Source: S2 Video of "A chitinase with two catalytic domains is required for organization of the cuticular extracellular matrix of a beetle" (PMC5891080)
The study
The authors work on the red flour beetle, Tribolium castaneum (GA-1 strain). They use RNA interference to lower the expression of TcCHT7, a group III chitinase with two catalytic domains, and examine what this enzyme does during development. Double-stranded RNA for TcCHT7 (200 ng per insect) is injected into late instar larvae, which are then followed to later stages. Control insects receive dsRNA for the Vermilion gene (TcVer).

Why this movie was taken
It monitors the locomotion of adults (1–2 days old) that developed from larvae injected with dsTcCHT7. The matching control movie (S1 Video, dsTcVer) is a separate file and is not shown here. There is a single panel: one beetle in a round, pale container, filmed with a Stemi 305 stereo microscope and a MediCAM-Z digital camera. It is ordinary colour imaging, with no fluorescent marker. Playback is 5 times faster than normal speed. No clock or scale bar is visible in the first and last frames, and the frame interval and total real duration are not stated.

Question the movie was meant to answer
How does an adult beetle move after TcCHT7 dsRNA injection at the larval stage?

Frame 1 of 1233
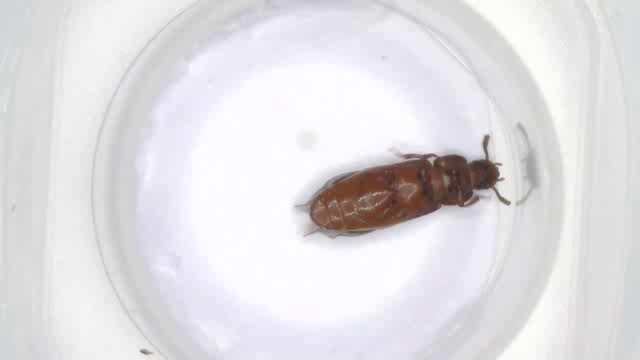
Adult walking depends on a chitin–protein exoskeleton. Leg muscles attach to stiff cuticular tubes and pull across flexible joints, while tarsi and claws grip the ground. The epidermis builds the cuticle as stacked chitin laminae crossed by pore canals, and crosslinking of its proteins hardens and darkens it. TcCHT7 is a chitinase, so it may trim or remodel chitin during this assembly. In earlier Tribolium work, losing it spared moulting but impaired abdominal contraction and wing expansion. Injecting dsRNA into late larvae lowers the enzyme while pupal and adult cuticle form, and the movie asks whether the resulting adult can move normally.

This beetle has reached the adult form, with clubbed antennae and tanned brown cuticle, so metamorphosis and pigmentation have gone largely to completion. It appears to lie on its back, because the segmented abdominal plates and leg bases face the camera. Thin, pale wing tips stick out past the abdomen, suggesting that the hindwings are not properly folded or that the elytra do not cover them. Only a few legs are clearly visible, and none visibly supports the body. Overturning alone does not prove a defect, since a healthy beetle can slip onto its back. One frame cannot show whether the legs move or the animal can right itself.

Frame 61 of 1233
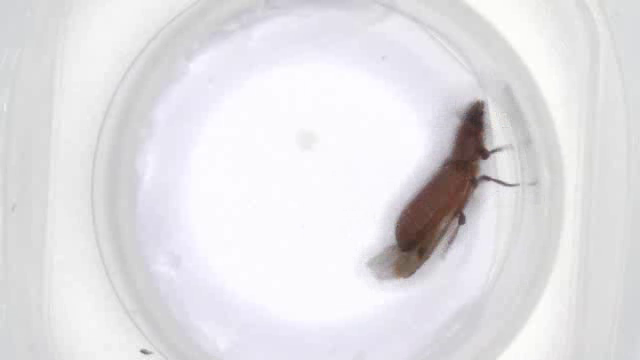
The beetle's nervous system and leg muscles are working: it struggles on its back, then rolls over far enough to show its side and wing covers. For most of the interval the legs change position between frames, sweeping out from the thorax and folding back while the body barely travels. In other insects, loss of ground contact under the tarsi releases such searching movements, driven by thoracic motor circuits. Here most strokes probably meet air, so they give little thrust. The turn comes late and quickly, with the body swinging round beside the wall and legs extending toward it; a claw may have caught there and provided leverage, though contact is not resolved.

So TcCHT7 knockdown has not abolished leg movement or rolling. The new view strengthens the wing reading: a membranous hindwing projects well past the elytron, consistent with failed wing folding or incomplete elytral coverage. Stable footing and walking are not yet shown.

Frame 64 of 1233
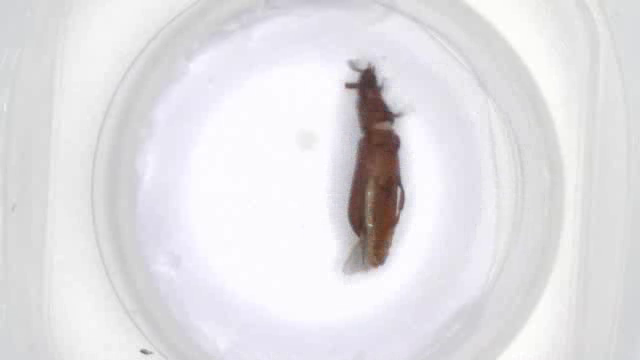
The beetle leaves the wall in a fast lunge but does not reach an upright stance: it is on its left side, with the right flank facing the camera. Within three frames the trunk shifts by more than a body width and its heading swings by nearly 40° away from the wall, too abruptly for the step cycles to be followed. The abdomen now fills more of the view and the elytron less than a moment ago, so the roll that had begun at the wall is already turning back toward the ventral side. Probably the legs that had been reaching toward the wall pushed off it, though a claw slipping free would look similar. Either way, the muscles still deliver enough force through the leg cuticle to move the body.

The flank shows how the wing lies. The elytron runs along the dorsal edge, legs and sternites lie along the ventral edge, and a pale hindwing stretches lengthwise between elytron and abdomen, its tip free behind them. This favours a hindwing that was not folded and tucked under its cover. Pale flexible membrane shows behind the prothorax, probably stretched as the forebody bends. No leg is seen supporting the body.

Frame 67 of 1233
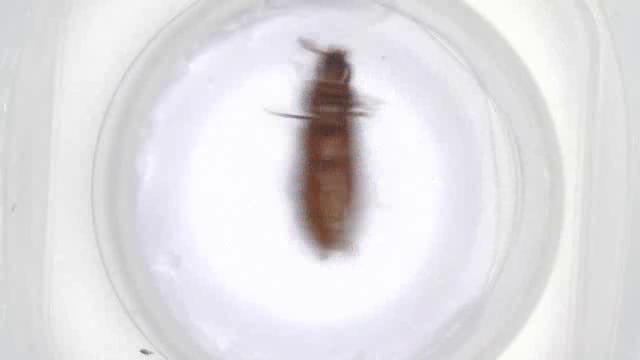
The beetle does not settle into a stance: the roll reverses and carries it from its flank probably onto its back. The whole body moves sideways, away from the wall, by about one body width. The elytron and the hindwing beside it are out of sight, while transverse thoracic and abdominal bands face the camera and legs spread from both sides of the thorax. The view is smeared by the speed, so the side facing up is not fully certain.

A sideways shift with the body axis nearly unchanged fits a roll rather than forward walking. The legs had reached the wall on one side only, so once that contact was lost nothing probably held the flank up, and the body fell back the way it had come. The unfolded wings might add to the imbalance, though that is a guess. The muscles clearly still move the legs and body quickly; what remains unproven is whether the legs can be planted and loaded together. A smooth floor could also cause slipping.

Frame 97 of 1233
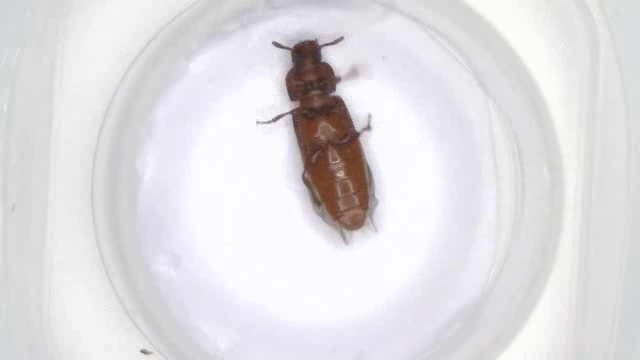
The beetle has rolled all the way onto its back, which confirms the suspected return roll: the coxae, sternal plates and abdominal sternites now face the camera. It searches for a foothold again, with its legs sweeping while the body stays nearly in place, then it pivots modestly and the head swings to one side. The animal's left hind leg stretches backward and later swings forward across the thorax, so its hip joint moves through a wide arc. The right hind leg stays bent against the abdomen throughout; it could be weak, caught or simply held there, and one short bout cannot separate these.

Pale membrane opens between prothorax and mesothorax, then narrows, so the forebody flexes there, probably as part of the righting effort. Hindwing tips project past the abdomen on both sides, making the wing fault look bilateral. Motor drive persists, but the beetle has not gained the upright posture needed to load its legs.

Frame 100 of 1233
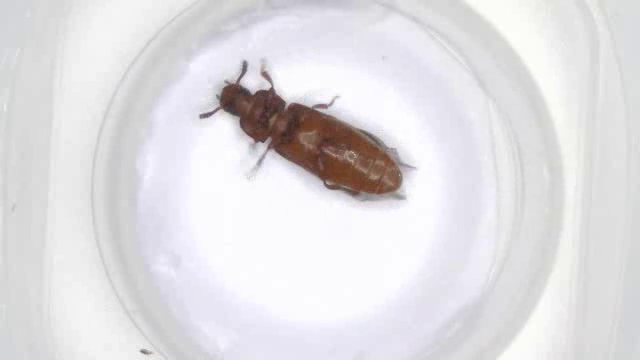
The beetle is still on its back: its struggling now spins the body without rolling it over. Within three frames it turns by roughly 40–45°, the head swinging toward its own right and the abdomen tip the opposite way. The midbody shifts little, and the sternal plates keep facing the camera. The rounded dorsal surface probably acts as a low-friction pivot, so a brief tarsal contact, or the reaction to a fast leg swing, could supply the torque. Which leg drives it is unresolved, because the right middle leg is blurred.

Both sides of the thorax still extend legs, showing that motor output reaches several segments. The right hind leg stays folded along the abdomen through this turn too, so it probably contributes little to the effort, although weakness, entanglement with the displaced wing and a held posture all remain possible. Righting needs a sideways tipping force; this turn produces mostly rotation in the floor plane. A smooth floor could defeat a normal beetle in the same way.

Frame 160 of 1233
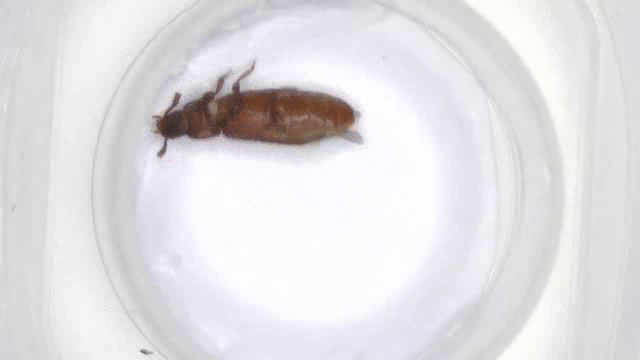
The beetle spends most of this interval in another stalled righting attempt, then tips partly onto its side in a short burst at the end. Until that burst its front and middle legs swing out and fold back on both sides while the body barely travels. The forebody also bends repeatedly at the pale joint behind the prothorax, so trunk muscles join the effort. The left hind leg appears to cross the abdomen at times, whereas the right one stays bent along the flank while it can be followed.

In the last few frames the beetle shifts headward and swings toward the wall. The ventral midline rotates toward the animal's left, where two legs reach out, and the opposite flank comes into view with a hindwing trailing behind. Left tarsi probably gained brief purchase, though no contact is resolved. Tipping force is therefore available intermittently, but the roll is incomplete and no weight-bearing stance is seen. The displaced wings or slippery floor could still contribute.

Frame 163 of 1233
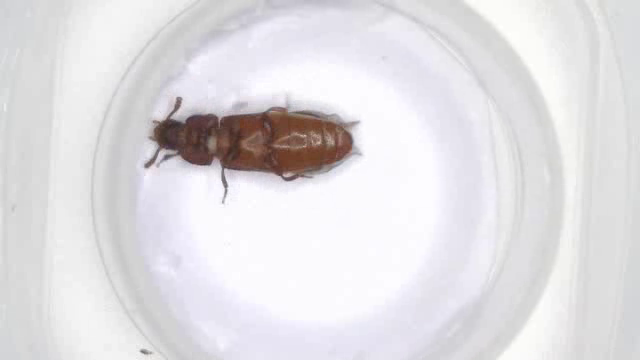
The beetle's righting attempt fails: within three frames it drops from its partial side tilt onto its back, with the coxae, sternal plates and abdominal sternites again facing the camera. The ventral midline swings back toward the animal's right, and the trunk shifts the same way by about half a body width while its heading stays nearly the same. This looks like a roll reversing rather than a step. The left legs probably lost whatever grip tilted the body before its weight passed the tipping point, although loss of contact is not resolved.

The right foreleg and middle leg now reach outward, so their motor output is not lost. The right hind leg remains bent beside the abdomen, with its knee clear of the flank, which makes it look less pinned but does not explain the posture. Wing margins show along both sides of the abdomen, supporting a bilateral wing fault. Whether these splayed wings resist rolling remains a guess.

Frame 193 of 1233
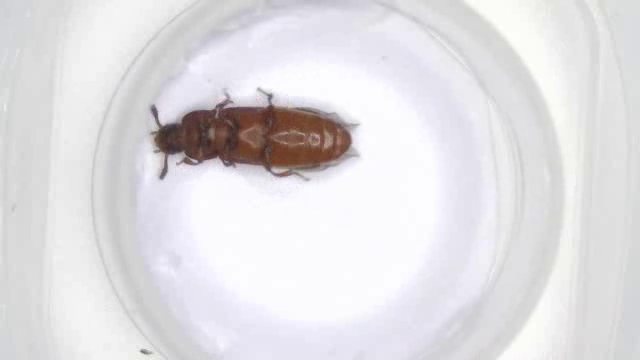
The beetle is stuck in another righting bout: its legs keep cycling, but the trunk neither rolls nor travels appreciably, and the sternal plates and abdominal sternites face the camera throughout. The left hind leg reaches outward, disappears from the flank and seems to cross the abdomen, then folds and reaches out again. The forelegs and middle legs sweep on both sides, some fast enough to blur.

The right hind leg now opens from its folded posture, straightening obliquely backward with its tip shifting, then partly bends again. This corrects the impression that it was fixed against the abdomen: it is neither fully paralysed nor firmly trapped, though its arc stays smaller than the left one's. The prothorax also draws back against the mesothorax and separates again, so the trunk is still flexing.

Motor drive thus reaches all three thoracic segments. What is missing is probably tarsal purchase to turn these strokes into tipping force; weak force or obstruction by the displaced wings remains possible.

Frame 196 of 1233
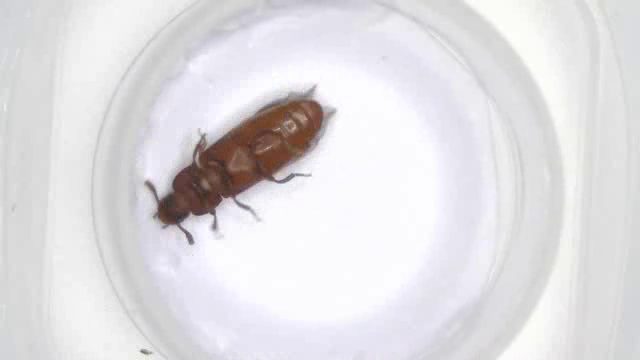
The beetle's struggle again turns into a spin on its back rather than a roll. Within three frames the body pivots by about 35–40°, the head swinging toward its own right and the abdomen tip the other way. The trunk shifts only slightly and the sternal plates still face the camera. This repeats the earlier fast pivot in the same direction, so force probably escapes as rotation in the floor plane instead of tipping the body.

All three right legs now reach outward, including the hind leg, whose tibia and tarsus stand well clear of the abdomen. That further weakens the idea that this leg is trapped or paralysed. The left hind leg, extended past the flank before, appears folded across the abdomen. A right-sided claw may have caught briefly, or the leg swing itself may have supplied torque; contact is not resolved.

Two separate hindwing tips splay beyond the abdomen, strengthening the case for a bilateral wing fault. Smooth flooring remains a possible contributor.

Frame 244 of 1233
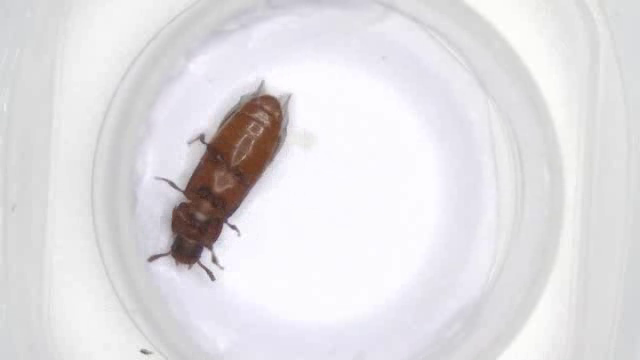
The beetle is still caught in the same failed righting cycle: its legs search for a foothold, then the effort escapes as a pivot on its back. For most of the interval the trunk stays nearly in place while legs on both sides reach and fold and the pale joint behind the prothorax opens and closes. The body then turns by about 25° and slides headward by roughly one-fifth of its length, mostly in a short burst, the head again swinging toward its own right. The sternal plates still face the camera, so little tipping force was achieved.

The hind legs exchange roles. The right one reaches out, curls against its flank and appears to fold over the abdomen as the left one extends. This weakens the earlier idea that the right leg has a restricted arc; both hips move, favouring poor purchase over paralysis.

The turn also uncovers a faint patch on the floor where the abdomen had been. The same patch lay there in the first frame, so this bout did not produce it. Both hindwing tips remain splayed.

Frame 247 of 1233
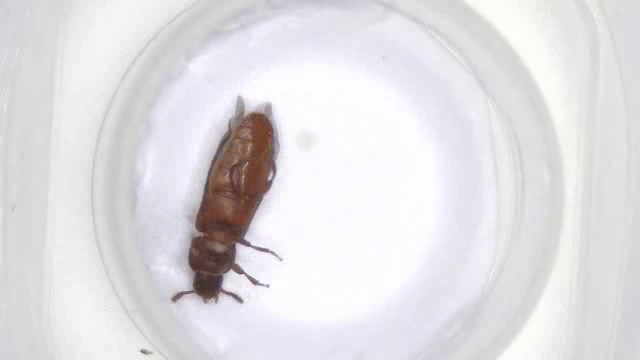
The beetle's struggle now adds a slight tilt to the pivot, and the trunk slides headward instead of only spinning on its back. Within three frames it moves by roughly an eighth of its length and turns another 10–15°, the head again swinging toward its own right. The right foreleg and middle leg reach out together, while the left middle and hind legs, extended a moment before, leave the left side. More of the left abdominal flank and elytral edge seems to face the camera, so the body has probably tipped toward the reaching legs. A brief right-sided tarsal grip could pull it that way, though contact is not resolved.

The left hind leg appears folded over the abdomen and the right one bends along its flank, so neither is extended to lever the body over. The beetle has not righted. Both hindwing tips still project. The floor patch does not move with the animal, so it belongs to the dish and not to the body.

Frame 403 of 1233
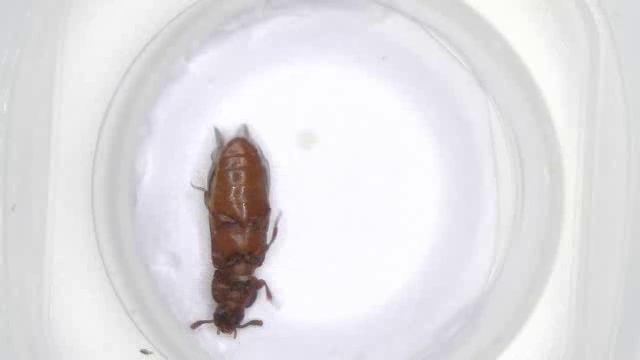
The beetle loses the slight tilt it had gained and goes back to struggling flat on its back. The sternal midline soon faces the camera again, so the apparent right-sided grip did not carry the body past its tipping point. The trunk then creeps headward by about one-sixth of its length, and the head swings roughly 20° more toward the animal's right. This gradual drift, unlike the earlier quick pivots, probably sums many weak or brief pushes against the floor.

Effort is spread across the body. The forebody first bends to one side, straightens, draws in against the mesothorax and extends again, while forelegs and middle legs reach out on both sides at times. The left hind leg unfolds from the abdomen and is held out past its flank for much of the interval, and the right one folds and reaches out. Paralysis is therefore unlikely, but poor purchase, weak force and obstruction by the still-projecting hindwings remain unseparated.

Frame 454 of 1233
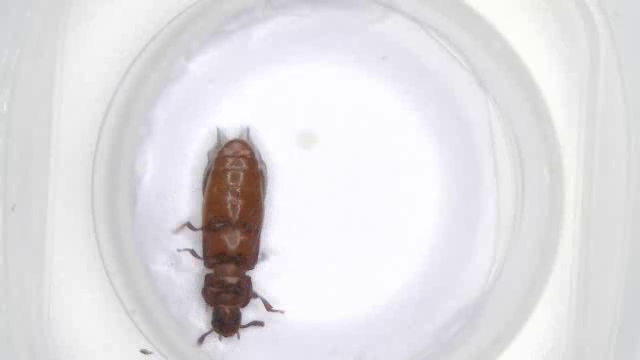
The beetle remains in the same righting bout, but even the slow headward drift has nearly stopped. The trunk shifts only a little sideways, its heading hardly changes, and the sternal plates and abdominal sternites keep facing the camera, so neither tipping force nor useful thrust builds up.

Drive to the legs has not faded. Forelegs and middle legs reach out on both sides at various times, and the hind legs exchange roles again: the left one reaches out and folds in, the right one extends, then the left one returns. This supports mobile hips on both sides, though not a coordinated stepping rhythm. The forebody draws in against the mesothorax and later extends, reopening the pale joint.

By the end the left middle and hind legs reach out together, yet the body does not tip, probably because their tarsi lack a firm hold. Weak force, slippery flooring or the still-splayed hindwings could also explain the failure.

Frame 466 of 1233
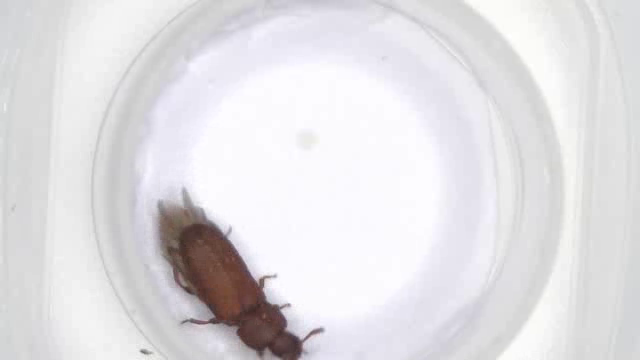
The beetle rights itself at last, and the legs of both sides now reach out around an upright body. The trunk first turns by roughly 35°, swinging the head away from the wall, while left fore and middle legs extend toward the wall. The prothorax twists relative to the abdomen, its leg bases turning toward those legs. The roll itself is then quick: the ventral side still faces the camera at frame 460, an oblique dorsal side at 463, and the full back by 466. Those legs probably found purchase on the wall or floor edge and forebody twist helped tip the trunk, though contact is not resolved.

The beetle then shifts headward slightly, with legs splayed on both flanks. So knockdown has not abolished righting, and poor purchase better explains the earlier failures than paralysis. Sustained walking is not yet shown.

The elytra lie together over the back, but the hindwings trail well past their tips, displaced toward the wall. Faulty hindwing folding or tucking, or elytra that are too short to cover the wings, would both give this picture.

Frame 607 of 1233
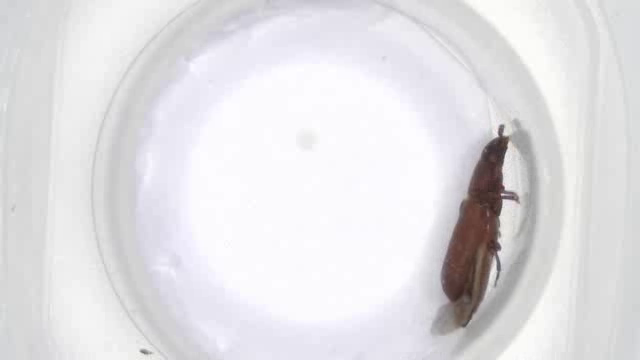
The beetle now walks: after righting, it follows the curved wall for nearly two body lengths and keeps its dorsal side largely facing the camera. Its heading swings leftward by about 130° as it keeps the wall on its right, where right legs reach out in turn. Antennal and leg contact with the wall probably guides the path and adds purchase; the control beetle in the matching movie also keeps mostly to the wall. TcCHT7 knockdown has therefore left enough muscle force and leg-joint movement for forward travel, although one short walk cannot establish normal gait or speed.

Progress is fastest early, stalls part-way round, then resumes and slows toward the end. The trunk then tips toward its left, bringing the right flank into view, probably as right tarsi try to climb or brace against the wall; another loss of balance is also possible.

The elytra meet along the midline while it walks, with the hindwings fanned out behind them. The tilt then exposes a pale hindwing running along the flank beside the elytron, with its tip trailing behind, so the wing lies outside its cover along much of its length.

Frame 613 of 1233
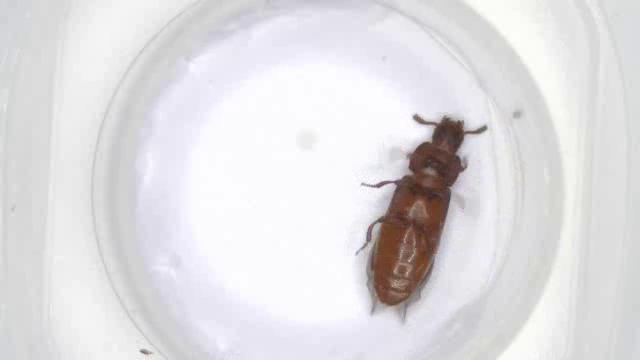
The beetle loses its upright posture again: the leftward tilt beside the wall was the start of a fall onto its back. It rolls over its left side, away from the wall, within six frames, then settles roughly a body width inward with its heading little changed. Coxae, sternal plates and abdominal sternites now face the camera. The right legs were the ones reaching toward the wall, so they probably pushed or climbed, lifting that flank until the body's weight passed its left-side support. Weak left footing or a slippery floor could also explain it.

After landing, the right middle and hind legs stretch outward, and blur beside the thorax on both sides suggests that other legs are already sweeping fast, so searching has probably resumed at once. The pale joint behind the prothorax is open again.

Both hindwing tips project past the abdomen, supporting a bilateral folding fault. Walking is thus possible after knockdown but easily interrupted here. The control beetle also topples from the wall onto its back in its own movie, so the fall by itself cannot be assigned to TcCHT7 loss.

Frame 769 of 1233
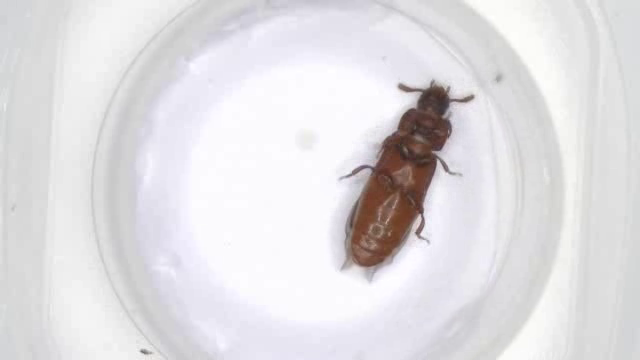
The beetle is back in a prolonged righting bout: its legs keep searching after the fall, but the trunk never rolls, and the sternal plates and abdominal sternites face the camera throughout. The body instead drifts with little net turn, headward by about one-seventh of its length and sideways by roughly two-thirds of a body width toward its own right, away from the wall. Weak or brief pushes probably add up to sliding along the floor rather than tipping force.

The hind legs switch sides again: the right one folds inward as the left one extends past its flank, and the right one later seems to reach out too. The right foreleg sweeps fast enough to blur. The forebody bends repeatedly toward the animal's left, the wall side, then straightens, perhaps seeking the sort of leverage that preceded the earlier success. This time no visible tilt follows, probably because the tarsi gain too little purchase.

Motor drive has therefore survived the fall. Both hindwing tips stay splayed, but whether they hinder rolling remains unresolved.

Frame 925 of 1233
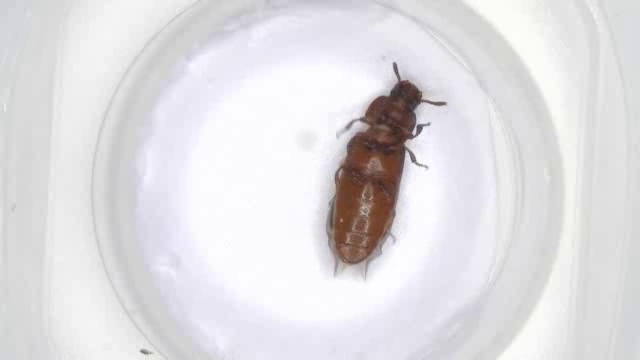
The beetle stays on its back and the righting bout goes on without tipping: the sternal plates and abdominal sternites face the camera throughout. The trunk drifts about half a body width toward its own right, away from the wall, and its head swings about 10° toward that side late on. Most of this drift comes before the final third of the interval, so brief pushes probably accumulate and then lose purchase. It also takes the animal further from the wall, where its earlier roll succeeded.

Activity persists but is uneven. The right foreleg sweeps repeatedly, sometimes fast enough to blur, and the left foreleg reaches beside the head. The left middle and hind legs stay out for much of the interval, until the hind leg folds back near the end. The prothorax draws in, closing the pale joint, then extends again.

Motor drive has not visibly faded, which still favours poor leverage over paralysis, although weak force or interference from the protruding hindwings remains possible.

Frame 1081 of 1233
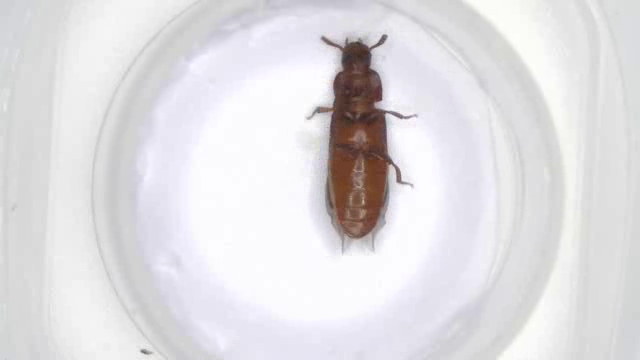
The beetle stays on its back, but its pushes now turn and slide it more than before. The trunk creeps headward by about one-sixth of its length. The head first swings roughly 15° toward the animal's left, the wall side, then nearly 30° back toward its right, mostly in one faster phase in the second half. During that faster turn the body also tips briefly toward its left, baring the right elytral edge, while left legs blur; within a few frames it is flat again. Some force therefore goes into rolling, but most thrust still goes into sliding and pivoting.

The left middle leg stays out for nearly the whole interval, and the left hind leg extends, folds over the abdomen, then stays out again. A right leg sweeps out repeatedly, often blurred, and its tip crosses the floor patch in view without changing it measurably. Contact with the floor is likely, since the body slides, so my early idea that most strokes meet only air needs qualifying: slipping or weak grip fits better.

The forebody shortens and re-extends, so trunk and leg muscles still work. Both hindwing tips remain splayed, with their effect on rolling unresolved.

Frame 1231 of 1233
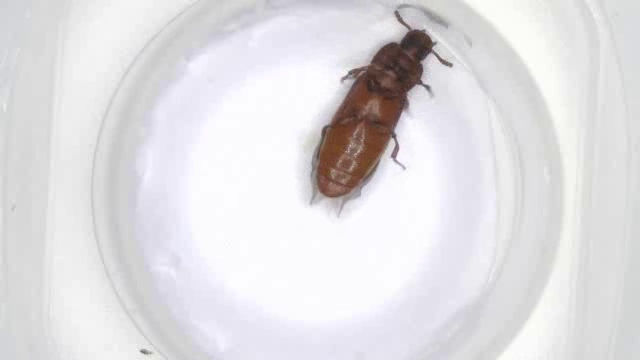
The beetle comes close to righting itself at the wall but ends the movie still on its back. The trunk first turns about 15–25° toward the animal's left and slides headward by about one-fifth of its length, until its antennae reach the wall. It then tips strongly toward its right, between about frames 1117 and 1126: the right middle and hind legs stretch out on the low side, while the left flank, elytron edge and a full-length hindwing rise into view. Right tarsi, perhaps the foreleg at the wall, probably gained brief purchase, though contact is not resolved. The tilt holds for roughly ten frames, then fails, and the sternal plates face the camera again by 1132. A weaker tilt the same way near 1216–1222 also falls back. Reaching the wall is therefore not enough to carry the weight past its tipping point.

Between these attempts the left hind leg stays out for much of the time, the left middle leg reaches and withdraws, the right hind leg folds and returns, and the forebody keeps flexing.

Across the movie, this knockdown adult keeps its motor drive and walks once, but rights itself only once and soon falls. Both hindwings remain unfolded. Poor footing or force transmission fits better than paralysis; cuticle weakness, wing interference and slippery flooring cannot be separated from these frames.

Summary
Beetle walking and righting require thoracic motor circuits to drive leg muscles that pull on stiff cuticle, while the tarsi grip the ground. TcCHT7 probably helps shape that cuticle as it forms, though no frame shows its structure. This adult is fully pigmented, but hindwing tips project past its abdomen from frame 1.

It starts on its back beside the wall, rolls onto its flank at frames 61–64, then falls back without becoming upright. From 70 to 460 its legs search and its forebody flexes, yet the effort mostly goes into pivots, slow drift and brief tilts (160, 247). Near the wall it rights itself between 460 and 466, follows the wall for nearly two body lengths by 607, then falls by 613. It stays overturned to frame 1231, with its legs still active; a strong tilt at 1117–1126 and a weaker one at 1216–1222 both fail. Real time is unknown.

The floor patch is present in frame 1, so it was not deposited during the movie.

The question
This knockdown adult moves its legs vigorously but seldom turns that movement into travel. It is upright for only about 145 of 1,231 frames (463–607) and on its back or flank for the other 88%. Hip movement on both sides and persistent searching argue against paralysis; unstable footing, poor grip or weak force transmission fits better.

The matching dsTcVer movie shows one control beetle in a similar dish. It mostly walks along or rears up against the wall. It too falls from the wall onto its back twice, but rights itself after roughly 130 and 70 frames, about 10% of that movie. The knockdown beetle's bouts last about 390 frames and more than 610, the last unfinished. Frame counts compare directly only if both files have the same frame rate. Overturning is thus normal on this floor, and failing to recover is what differs. With one beetle per treatment, the cause still cannot be assigned firmly to TcCHT7 loss.

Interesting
1. Both hindwings stay outside their covers (frames 1, 244, 607, 1231), although the elytra meet along the midline (469); in the control no hindwing shows beyond the elytra. Group III chitinases are linked to wing expansion (PMC3097210), so TcCHT7 loss may impair wing folding or elytral length. I am confident of the exposure, not the cause. Compare wing and elytral cuticle by electron microscopy in dsTcVer and dsTcCHT7 adults, and test whether trimming the wings improves righting.

2. The one righting came beside the wall with left legs reaching sideways (before 466), and both control rightings also came beside the wall. Yet the knockdown beetle's tilts near the wall at 1117–1126 and 1216–1222 fell back. Sideways purchase may be necessary but not sufficient; this is moderately likely. Test righting on rough and smooth floors, with high-speed side views of the tarsi and claw imaging.

3. Fast pivots on the back first favour one side. Before the righting, all ten turns of more than 8° in three frames swung the head toward the animal's right; after the fall, three went right and four left. This could reflect unequal leg force, position relative to the wall or chance; my confidence is low. Score turning direction in many control and knockdown beetles, and measure force and cuticle stiffness in left and right legs.

